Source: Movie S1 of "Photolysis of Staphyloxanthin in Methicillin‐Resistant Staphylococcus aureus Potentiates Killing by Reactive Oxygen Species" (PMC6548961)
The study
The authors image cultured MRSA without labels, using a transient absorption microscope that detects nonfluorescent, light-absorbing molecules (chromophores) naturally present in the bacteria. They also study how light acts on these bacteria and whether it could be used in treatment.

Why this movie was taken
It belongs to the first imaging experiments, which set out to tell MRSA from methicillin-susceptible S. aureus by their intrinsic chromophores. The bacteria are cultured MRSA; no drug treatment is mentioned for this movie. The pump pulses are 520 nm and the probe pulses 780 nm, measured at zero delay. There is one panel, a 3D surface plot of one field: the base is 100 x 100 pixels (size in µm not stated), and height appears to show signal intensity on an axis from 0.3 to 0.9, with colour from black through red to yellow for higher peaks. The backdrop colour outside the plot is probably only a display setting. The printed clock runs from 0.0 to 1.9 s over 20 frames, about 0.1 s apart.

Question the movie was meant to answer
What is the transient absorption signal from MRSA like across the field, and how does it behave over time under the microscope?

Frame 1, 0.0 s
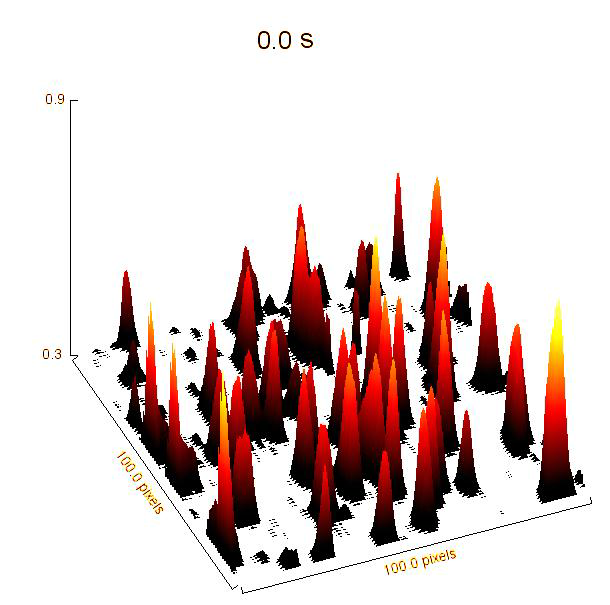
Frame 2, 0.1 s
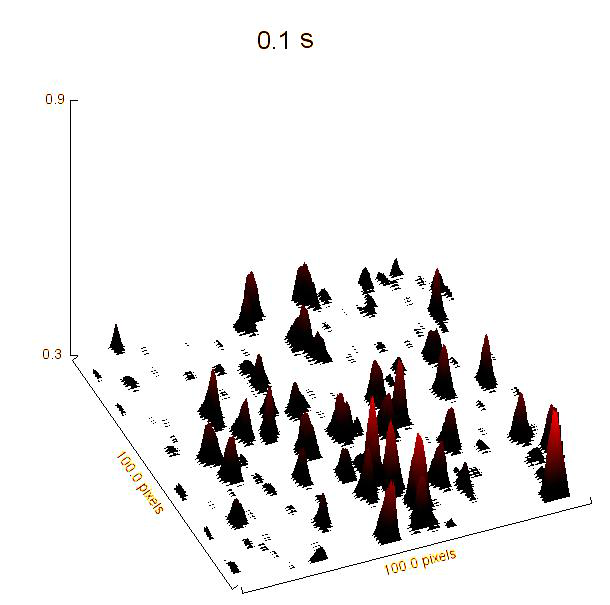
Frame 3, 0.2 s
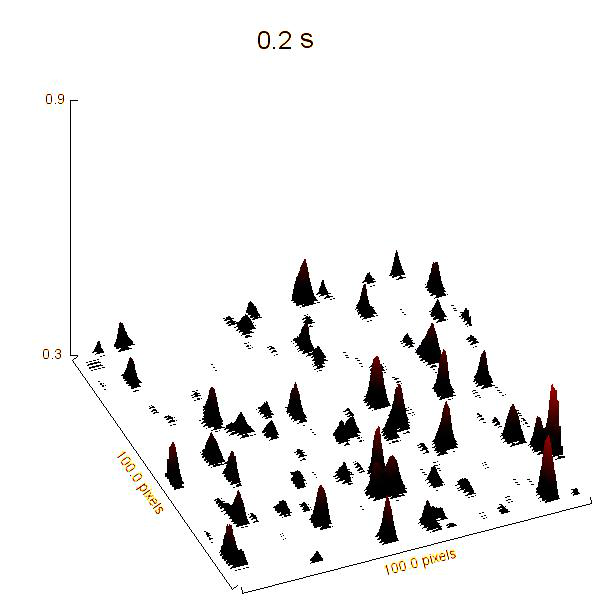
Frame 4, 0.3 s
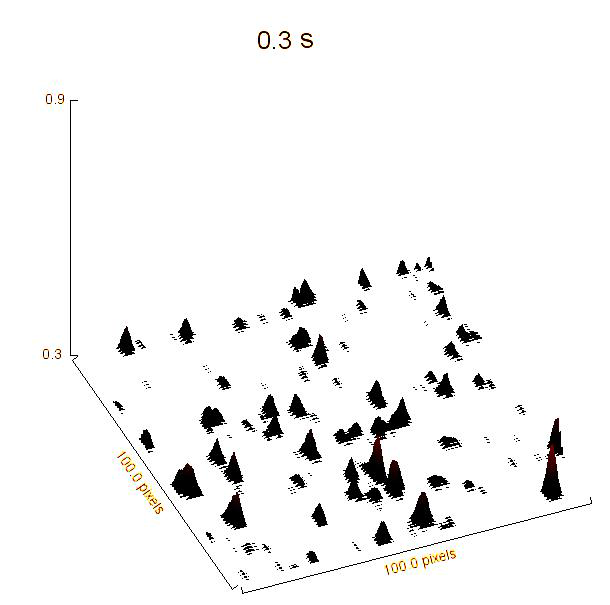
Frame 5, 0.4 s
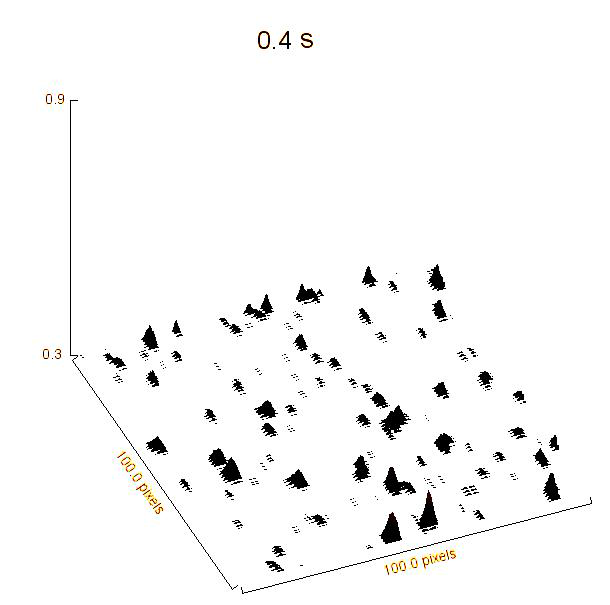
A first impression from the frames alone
The pigment may be destroyed in far less illumination time than the clock suggests. Seen: over half of the visible signal goes in one frame step. Inference: if this is a point-scanned image, 100 x 100 pixels in about 0.1 s allows at most about 10 µs per pixel per frame, and less if the panel is a crop. Each cell would then get a short light burst followed by a long dark gap, and most of its pigment would go within a few passes. Staphyloxanthin triplets last microseconds (PMC7080515), similar to such a burst, so triplets could build up within a pass but relax before the next. The 0.0 s image itself would already be partly bleached, understating native pigment. The scan mode is not stated.

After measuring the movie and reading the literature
Bacterial pigment fades fast; scan-burst effect remains untested
The golden pigment signal in MRSA falls by about half between the first two 0.1-second images, and because the laser is swept point by point each spot was probably lit for only tens of microseconds in that time, but no test here or in the papers read shows that the burst-and-gap pattern itself speeds the bleaching.

First, what could not be tested. The claim that triplets build up within a scan pass and relax in the gap needs equal-dose exposures with dwell or gap varied. None exists in this movie or in the passages I read.

Staphyloxanthin, the golden carotenoid of S. aureus, gives the signal here. In this one field, 28 of 31 matched peaks fell between frames 1 and 2, in place and well above chance matching. Whether a typical cell lost more than half depends on the hidden background: 10 to 18 of 31 did. Plotted area fell 55%, summed height only 45%, so the 0.3 floor exaggerates the drop. The authors plot the same decay, about 0.44 at 0.1 s.

The scan premise is right: the supplement describes galvo raster scanning. If the panel is the full scan, dwell is at most 10 us per pixel, and a molecule gets roughly 17-54 us of light per frame for plausible focal sizes. The paper calls its time axis the duration of irradiation and does not correct for this. That is arithmetic, not new biology.

Dose alone could suffice. Each frame delivers 24 J/cm2 per mW. At powers used elsewhere in the paper, and allowing for weaker absorption at 520 nm, one pass is comparable with the LED dose that halves the pigment in cells. Movie power is unstated.

Several measurements go against the simplest dose model. Uniform first-order bleaching predicts 0.19 by frame 3, where the authors plot 0.33; a second-order model gives about 0.29. Concentration dependence, as the authors propose, or a spread of rates is needed; the hyperbola cannot separate them. Joint fits to the pump series favour a rate steeper than dose, but the exponent swings from 1.18 to 3.43 by power pair and is below 1 from half-times.

The first image is probably partly bleached, at 0.52-0.68 of native signal in raster simulations. The pump series agrees, but signal saturation fits almost as well.

The nearest opened paper, PMC7080515, shows ns pulses beat an LED about tenfold per dose in cells but not in extract, and invokes microsecond triplets. Doubling pulse power at fixed dose changed little. Scan-speed effects are known for dyes and similar triplet arguments exist for label-free imaging.

Verdict: the decay and triplet model are in the source; the clock correction is valid but elementary; dwell-and-gap dependence is open.

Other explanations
(1) Triplets build up during a dwell and relax in the gap (first reader). For: microsecond triplet lifetime stated; such effects known for dyes and proposed for label-free NIR damage. Against: not needed by dose; doubling ns peak power at fixed dose changed little. Untested. About 10% as main cause.
(2) Second-order annihilation within single pulses, triplet pairs by singlet fission in packed pigment (authors). For: frame 3 fits better than uniform first order, naftifine slows decay. Depends on packing and peak power, not dwell. About 40% as a contributor; may coexist with the best reading.
(3) Spread of first-order rates (depth, cell to cell). A gamma spread gives exactly (1+t)^-q; free fit q = 1.04, so the hyperbola cannot tell it from (2). Against: naftifine slowing needs a further reason. About 30% as a contributor.
(4) First image already partly bleached. Raster simulation matched to 0.44 retention: first frame is 0.68 of native (first order) or 0.52-0.54 (second order). Support in data: Fig S4a first-frame signal scales as pump power to 0.29, not 1; fits with prior exposure need 0.07-0.12 s, about one frame. Against: with no prior exposure and saturating signal the fit is almost as good (rms 0.051 v 0.046); probe-series amplitudes are not proportional to probe power, so amplitudes are suspect. Likely (65%), size unknown.
(5) Motion, focus or display: about 5%; matching beats chance and axes are fixed. Three of 31 matched peaks did not fall, so some mismatch or motion is present.

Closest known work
Nearest: PMC7080515 (opened; passages and section 2.1 read, supplement not available to me). Same group; microsecond triplets and annihilation invoked; in MRSA colonies 80% loss needs <18 J/cm2 with ns pulses v >180 J/cm2 with LED; no difference in extract; doubled pulse power at fixed dose, minor change. Same: bleaching in cells is not set by dose alone. Differs: wide-field 460 nm ns pulses; no scan dwell or gap series in the parts read.
PMC6548961 (source, opened): same decay and second-order/triplet model; no duty-cycle correction.
PMC4589784 (opened passages): scan speed and triplet relaxation change bleaching of STED dyes; effect virtually absent in conventional confocal (abstract).
PMC12407279 (opened passages): equal-dose pulse-binning test, unrelaxed triplets proposed for label-free NIR damage; other molecule and readout.
PMC10745725 (abstract only): CW 460 nm treatment.
Left as new: only the duty-cycle correction and the untested dwell/gap prediction for this pigment.

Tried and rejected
Display or motion as the cause: rejected by peak matching. Brighter cells bleaching faster: raw correlation -0.8 mostly shrinks after background subtraction (retained 0.48 bright v 0.54 dim) and is biased by the 0.3 floor, so not used. Power law from Fig S4: 0.56-0.71 from half and 1/e times, 0.37 from the authors' S4e, 1.1-1.5 from joint fits, 1.18-3.43 by power pair; unstable, possibly different colony spots, so no exponent is claimed. Uniform first-order raster model: fails on frame 3. Slow-axis asymmetry within a frame: simulation predicts a shift of at most 0.06 um (0.3 pixel) in frame 1 for the second-order model and none changing over frames for the first-order model; too small to see in an occluded 3D plot. Colony v single-cell field size as a dose test: powers and scan sizes not stated for each.

